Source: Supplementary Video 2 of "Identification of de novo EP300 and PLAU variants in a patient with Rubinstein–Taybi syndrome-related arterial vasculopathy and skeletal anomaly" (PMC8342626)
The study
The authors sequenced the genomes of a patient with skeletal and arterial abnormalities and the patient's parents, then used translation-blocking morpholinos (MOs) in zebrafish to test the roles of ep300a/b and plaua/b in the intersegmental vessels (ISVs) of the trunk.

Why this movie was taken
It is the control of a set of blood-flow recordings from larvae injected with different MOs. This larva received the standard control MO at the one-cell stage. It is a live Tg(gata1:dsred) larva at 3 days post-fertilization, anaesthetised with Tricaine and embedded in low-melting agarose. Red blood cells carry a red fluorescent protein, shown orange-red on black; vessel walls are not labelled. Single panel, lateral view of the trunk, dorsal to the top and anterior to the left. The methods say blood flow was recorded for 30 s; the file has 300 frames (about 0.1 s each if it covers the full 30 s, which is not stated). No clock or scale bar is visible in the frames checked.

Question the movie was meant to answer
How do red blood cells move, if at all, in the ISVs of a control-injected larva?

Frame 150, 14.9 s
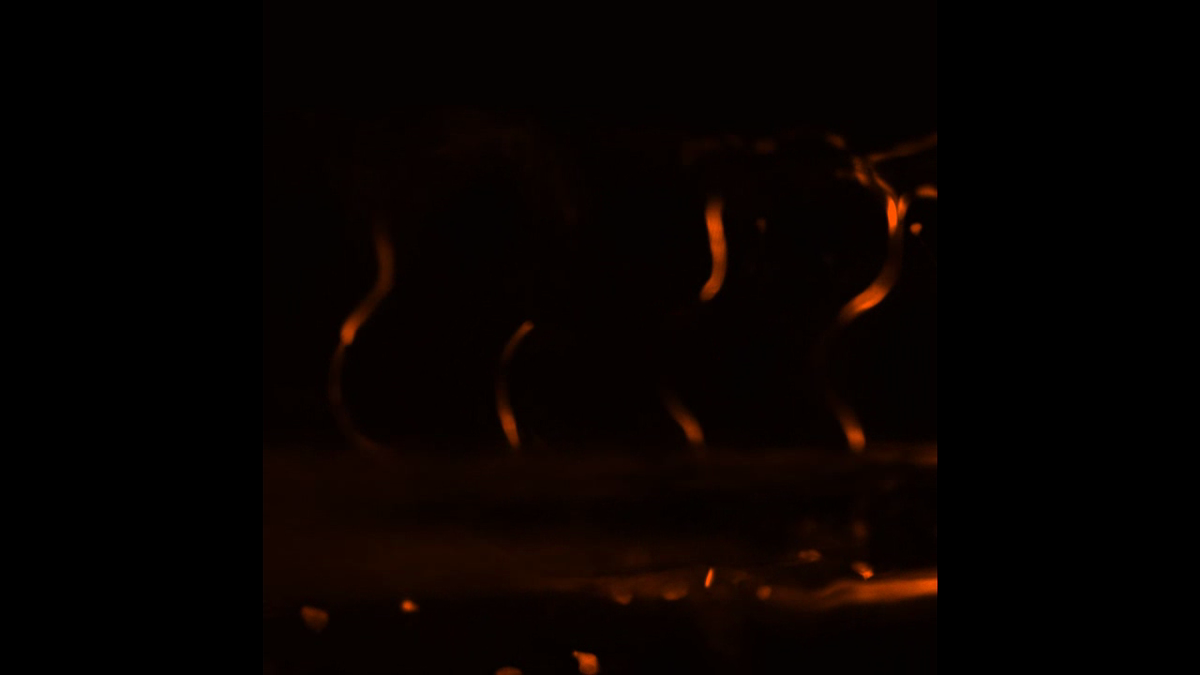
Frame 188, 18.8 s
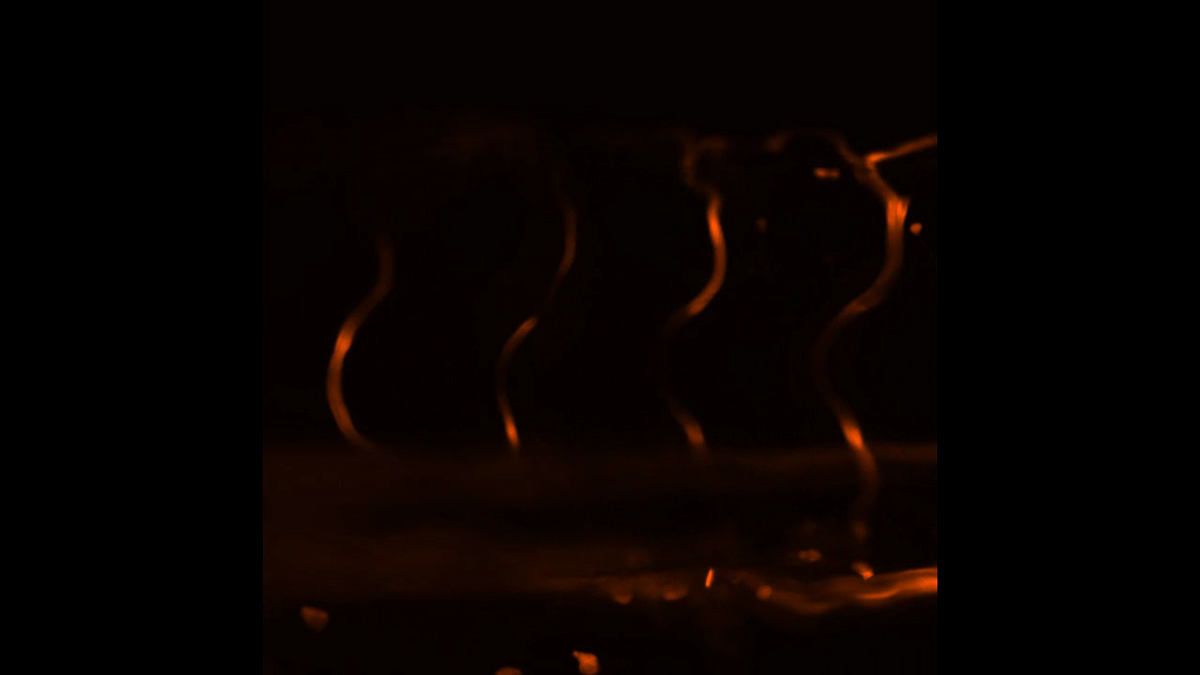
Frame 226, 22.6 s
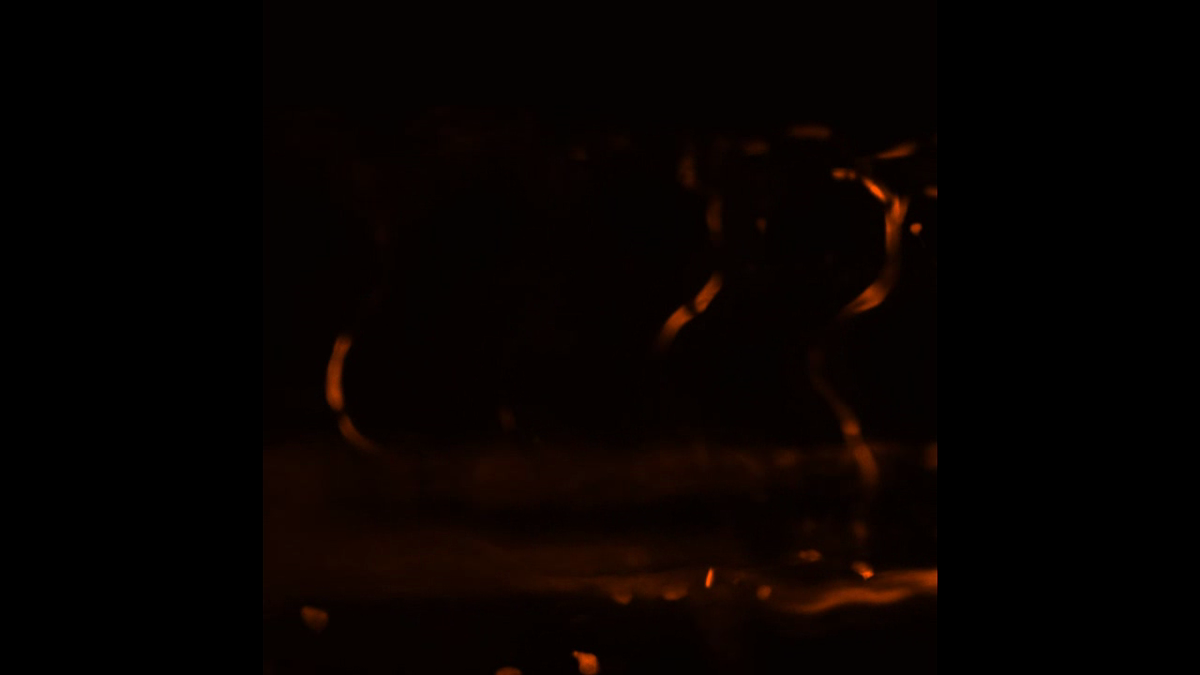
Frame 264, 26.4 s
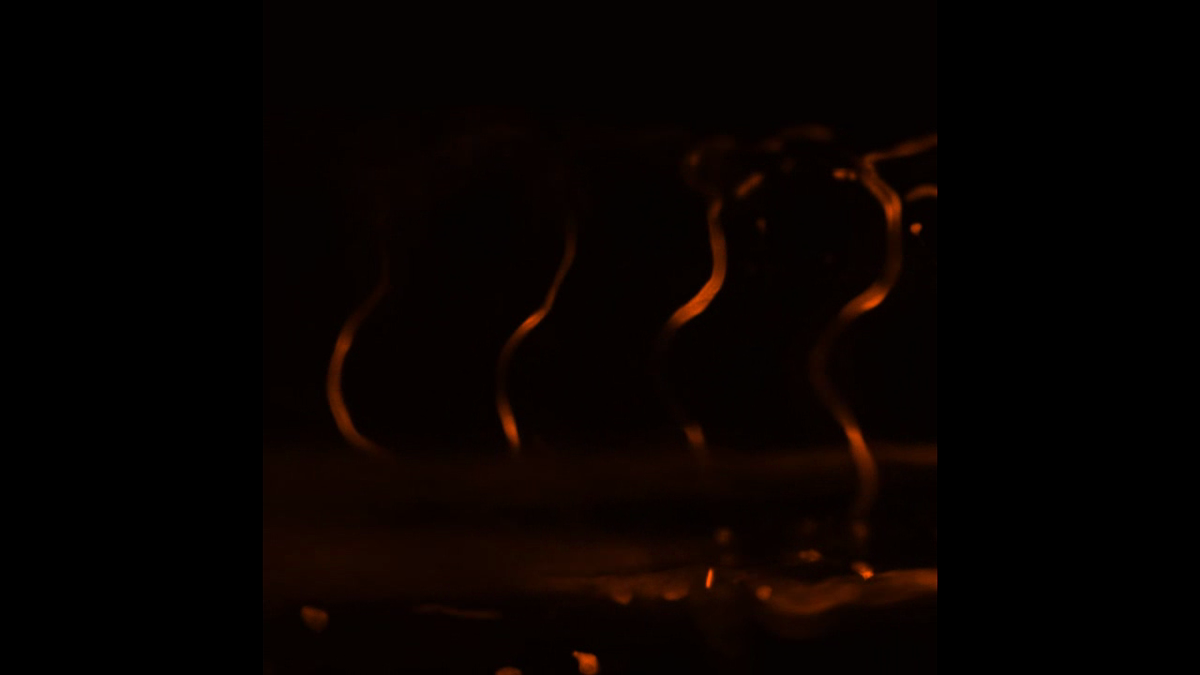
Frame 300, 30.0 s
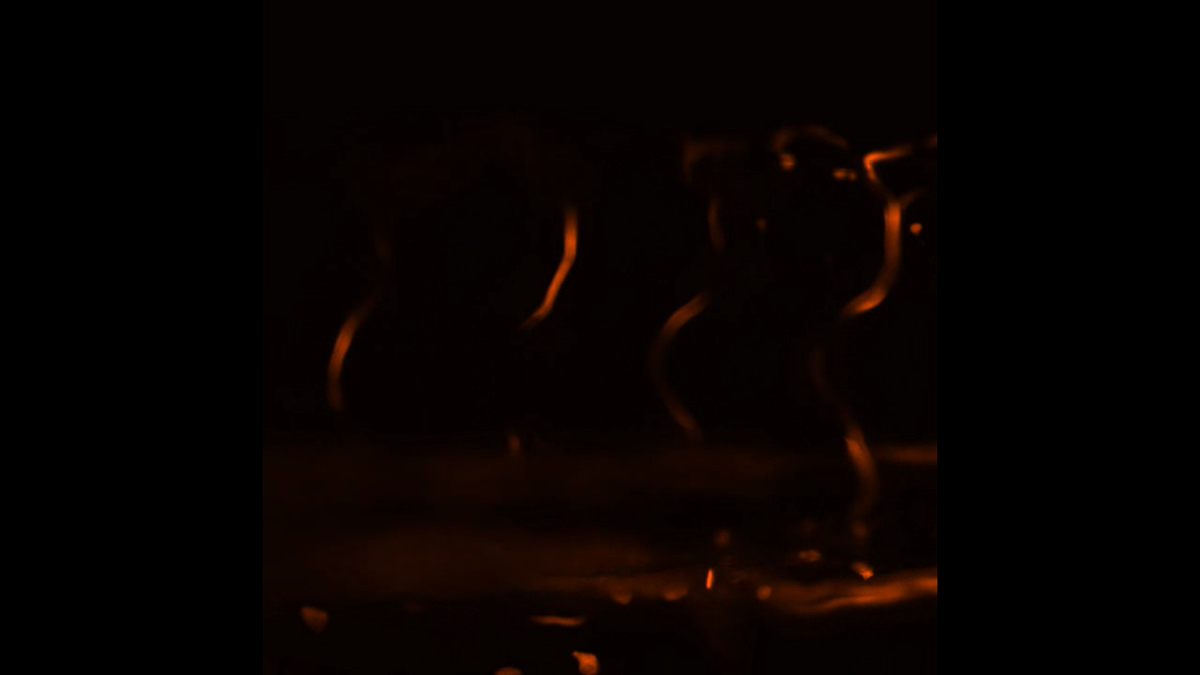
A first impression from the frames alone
A small cell cluster becomes held at a site where earlier cells also paused. Seen: a small elongated, lobed cluster drifts tailward, reaches this site at about 19.2 s and stays there to the end while other cells stream past. A pair paused at nearly the same place at about 3.3-4.6 s before leaving, and faint cells appear close by at about 12-13 s. Inference: a narrow mouth, a stagnation pocket or an adhesive endothelial patch holds cells. A recurrent site argues for local vessel geometry rather than an unusual cell. This happens in a control larva, so brief holding of single cells should not by itself be scored as a knockdown defect.

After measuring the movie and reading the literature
Red cells often wait at a side-channel exit
In one control zebrafish larva, five of seven red cells taking one arm of a thin side channel clearly stopped near the same exit, and the last stayed there for the remaining 10.8 seconds while blood streamed past.

No wall label, flow measurement, cell marker or second larva with this channel is available, so the cause of the hold cannot be tested here. What can be checked is the movement, and that is real.

Near the dorsal edge a thin bridge links the tops of ISV3 and ISV4. Cells drop in through a T and leave to either vessel, both carrying blood downward. One bright, dumbbell-shaped cell reaches the ISV4 mouth at about frame 193 and stays to frame 300, 10.8 s. The time step agrees with Fig 7A. It creeps about 0.7 µm; a fixed spot does not drift.

Seven cells took this limb. Five stopped clearly near its mouth, a sixth for only about four frames, and the seventh was too faint to count. The five earlier counted cells left after 4-19 frames, median 11. Cells of different brightness behave alike, and width gives no sign of different focal planes. So the reader was right that the site recurs, and undercounted it. A pocket off the path is unlikely, since cells leave through the site. But this mouth is not unique: two of five cells were held for 8 frames or more at the ISV3 mouth, and several paused inside the bridge.

In five chosen queues the follower moved within two frames of the leader's exit, as single-file plugging predicts. Three facts limit that reading. The queues were picked after seeing the data. Three pauses and one slow entry had no labelled leader at the mouth. Cell width is not smallest at the mouth, so a narrow exit is unsupported. Weak, varying flow in a cell-width bridge is the best account of the short pauses, about 70%. The final hold is more than five times longer than any earlier one, so adhesion, a stiffer cell or fading flow remain open for it. A 2.3 Hz tremble of the held cell could be the heartbeat, but no matching peak was found in the trunk vessels.

The paper does not describe this: Fig 7A prints the first 0.3 s and only 7D marks stalled cells. None of three other movies has a comparable bridge. Transient occlusion of fine trunk vessels by red cells is known (PMC5747476). What is left is one larva's example of repeated holding near a bridge outlet. The reader's caution stands for this control: a stationary red cell is not by itself a knockdown defect.

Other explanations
Not mutually exclusive.
1. Adhesion of G or a sticky wall patch: 25% for G, 5% for the shorter pauses. For: dwell outlier, almost immobile. Against: five earlier counted cells (B-F) left the site. Marker needed.
2. G is stiffer or another cell type: 15%. For: outlier. Against: brightness, width and shape resemble other bright cells. Marker needed.
3. Flow in the ISV4 limb fading, e.g. a closing vessel: 20%. For: G's slow entry at f170-183. Against: none of the data measure plasma flow; the other limb still carried K and L.
4. Shared flow changes instead of mechanical queueing behind a leader: about 50%, not separable here; favoured by pauses without a labelled leader.
5. Stagnation pocket beside the path: 5%. Against: cells transit through and leave from the site.
6. Different plane, drift or repeated frames: under 3%.

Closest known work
Nearest, opened: PMC5747476. Zebrafish trunk red cells squeeze through and transiently occlude fine segmental vessels, with feedback on routing. Same: cell occupancy slows a fine trunk vessel. Left as new: a repeated hold near the outlet of a dorsal bridge in one larva; not found in the passages read.
Opened: PMC3419171. Low, variable, sometimes bidirectional flow in redundant midbrain segments before pruning. Same: redundant low-flow loop. Differs: brain, longer times, no outlet hold in the passages read.
Not opened, abstracts only: PMC11480766, PMC13351919, red cells lingering at bifurcations; here the clearest holds are near converging outlets.
Not opened, abstracts only: PMC13334891, PMC8754422, capillary stalling in brain.

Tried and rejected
Centroid tracking merged with the bright ISV near the mouth, so its stall counts were dropped. Patch correlation slipped on D and part of F; hold times are read from the kymograph. Automatic occupancy found B-G but not A. No matching heartbeat peak was found in trunk brightness. Narrow mouth: not supported by width. Diversion of later cells by G: 2 of 2, too few. My first wording, that every cell pauses at the exit, was too wide and is withdrawn.

